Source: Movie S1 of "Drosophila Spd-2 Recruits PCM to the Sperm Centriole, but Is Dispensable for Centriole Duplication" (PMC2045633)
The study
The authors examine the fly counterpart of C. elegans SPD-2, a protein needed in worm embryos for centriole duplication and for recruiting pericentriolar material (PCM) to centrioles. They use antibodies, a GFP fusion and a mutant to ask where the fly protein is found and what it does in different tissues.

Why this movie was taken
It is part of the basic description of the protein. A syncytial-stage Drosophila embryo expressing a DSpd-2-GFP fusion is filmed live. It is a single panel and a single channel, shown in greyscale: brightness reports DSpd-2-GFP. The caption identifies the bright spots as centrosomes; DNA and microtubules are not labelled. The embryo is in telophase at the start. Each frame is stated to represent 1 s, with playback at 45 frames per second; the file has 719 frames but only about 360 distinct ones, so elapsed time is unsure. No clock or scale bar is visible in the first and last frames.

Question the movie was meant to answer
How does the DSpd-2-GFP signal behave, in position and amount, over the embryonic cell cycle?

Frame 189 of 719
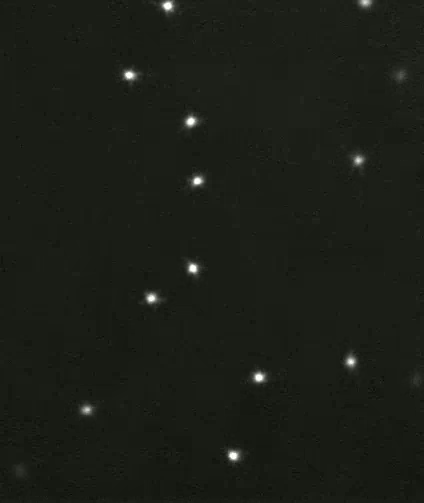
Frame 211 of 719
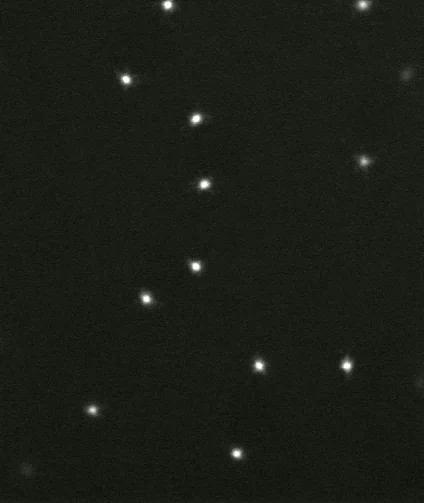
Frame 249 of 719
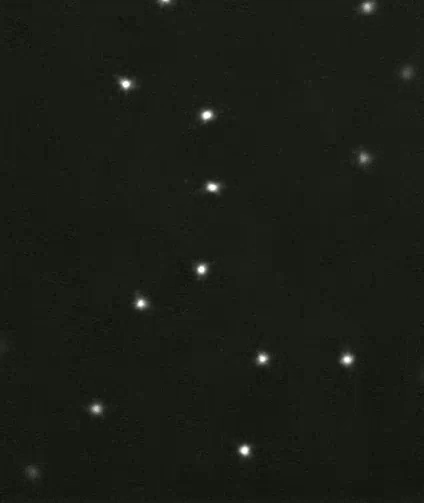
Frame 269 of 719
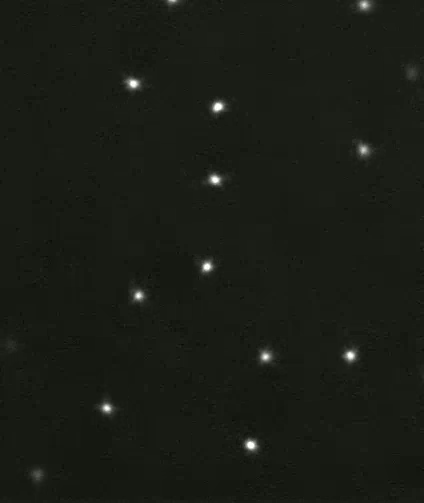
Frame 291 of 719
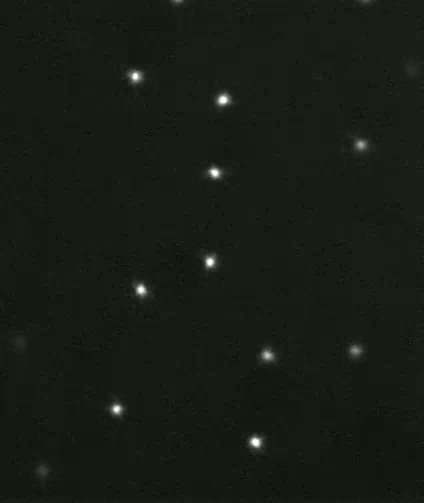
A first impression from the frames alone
Non-sister centrosomes approach to a common minimum distance and hold it through spindle elongation. The notes follow sister spacing; spacing between neighbours shows something else. Reading positions off the contact sheets, with the central pairs' plateau sister spacing taken as 1, the facing upper central and lower central poles close from about 1.8 at the start to about 1.2 by frame 185. They then stay between about 1.0 and 1.2 until 717, although both spindles lengthen greatly and the line joining the two poles swings by roughly 45 degrees. The facing lower central and bottom-centre poles close from about 1.5 (frame 269) to about 1.1 by 472, then hold nearly constant to 717. The bottom-centre and lower right-hand inner poles approach to about 1.15-1.2, stay near there, and move apart late. Poles that roll around each other without coming closer suggest an exclusion distance. Other work on syncytial fly embryos supports spacing by asters and cortical furrows. Here, overlapping asters that repel, or an actin barrier, are guesses because neither is labelled.

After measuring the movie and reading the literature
Neighbouring fly spindle poles keep a minimum distance
In one fly embryo whose many nuclei share one cell, poles of neighbouring spindles that came close never got nearer than about 7 micrometres as seen in the image, even as the spindles doubled in length, but only some pairs stayed at that distance, and such spacing is already known.

What could not be tested comes first. There is one embryo, no depth, no microtubule or actin label and no perturbation. A search for active repulsion in the motion came out empty: pairs under 85 px approached as often as they parted.

What is seen: I tracked eleven centrosomes through frames 1-717. None of 51 tracked non-sister pairs went below 68 px. Screening every detected spot added two edge pairs, with minima of 76 and 82 px. So six pairs came close and none went below 68 px, about 7 um if Figure 1B gives the scale.

Holding that distance is less general. Of the reader's three pairs, two hold. The upper and lower central inner poles average 81 +/- 5.5 px while their spindles grow from under 80 to about 170 px. The lower central and bottom-centre poles settle near 78-80 px. The third pair drifts from 85 to 112 px. A fourth pair, not listed by the reader, touches 76 px and then separates to about 175 px.

Does the gap need active spacing? The test could be run for two pairs and only one says yes. With frame-313 axes and centres frozen, measured elongation would bring the central poles to about 50 px; they stay near 80 because the spindle centres move from 145 to 179 px apart and the axes turn. For the lower pair, frozen axes already leave 73-94 px. The swing of the line between the central poles is mostly geometric: 77 to 48 degrees with frozen axes, 38 observed. Doubling the number of sites predicts a spacing of about 92 px from the first frame, not far from the shortest late gaps. A random-axis comparison favours spacing late in the movie but is weak.

The cause is therefore inferred. The likeliest is the known one: neighbouring asters separate at short range and furrows stop spindles colliding. De-Carvalho and colleagues show microtubule-dependent separation of Spd2-GFP asters in fly explants and cite earlier work on order in the embryo. Furrow defects cause spindle collisions. This movie cannot choose between asters, furrows and plain density.

The source paper uses the movie for localisation and signal level. The text passages, Figures 1-4, the supplement text and Figure S1 show no spacing analysis. The other two movies are single neuroblasts, so repetition is untestable.

Verdict: a real minimum distance in one embryo, overstated as a common hold, showing known behaviour.

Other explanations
(1) Density and geometry without pair-specific exclusion, about 30%. FOR: nearest neighbours about 130 px at frame 1; doubling the sites predicts about 92 px, and the shortest late gaps are 76-97 px. MI-BI needs no exclusion. Most of the "rolling" is geometric: frozen axes take the line from 77 to 48 degrees by 623, observed 38. AGAINST: the UI-MI counterfactual, and 0 of 6 close pairs below 68 px. The inner median late gap (93-114 px) is larger than 92, so the density sum is only rough.
(2) Actin caps/furrows rather than asters: cannot be separated here. FOR: furrow loss gives spindle collisions (PMC10153138). AGAINST it being required: explant asters separate without a compartmentalised actin cortex (PMC10911390).
(3) Depth/projection, about 5% as the whole cause. Spot brightness changes several-fold, so depth varies. Offset shortens projected distances, so it cannot make a floor, but constancy may be approximate.
(4) Tracking swap or cut before 719: rejected.

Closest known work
PMC10911390 (opened in passages): de-Carvalho 2024, Spd2::GFP asters in gnu embryo explants. SAME: asters separate microtubule-dependently to a steady distance; the paper cites its 2022 study for short-ranged aster repulsion ordering syncytial nuclei. DIFFERENT: nucleus-free interphase explants, no elongating spindles; steady distances scale with explant size rather than one fixed value.
PMC10153138 (opened in passages): furrows keep neighbouring spindles from colliding. DIFFERENT: no pole-to-pole traces in the passages read.
Not opened: Telley 2012, Kanesaki 2011, de-Carvalho 2022, Deshpande 2021a (cited in PMC10911390, not found by the searches), which may plot this; PMC10627822 (abstract only, C. elegans non-sister spacing by dynein).
LEFT AS NEW: only the pole-by-pole trace through anaphase in one embryo.

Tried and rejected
Common hold: refuted by BI-RI and TL-TR. Rolling as separate evidence: mostly geometric. Repulsive velocity law: not seen. Closer pairs among untracked spots: none between 20 and 70 px, though out-of-focus poles can be missed. Cut or swap before 719: not found. Control movies: single cells.

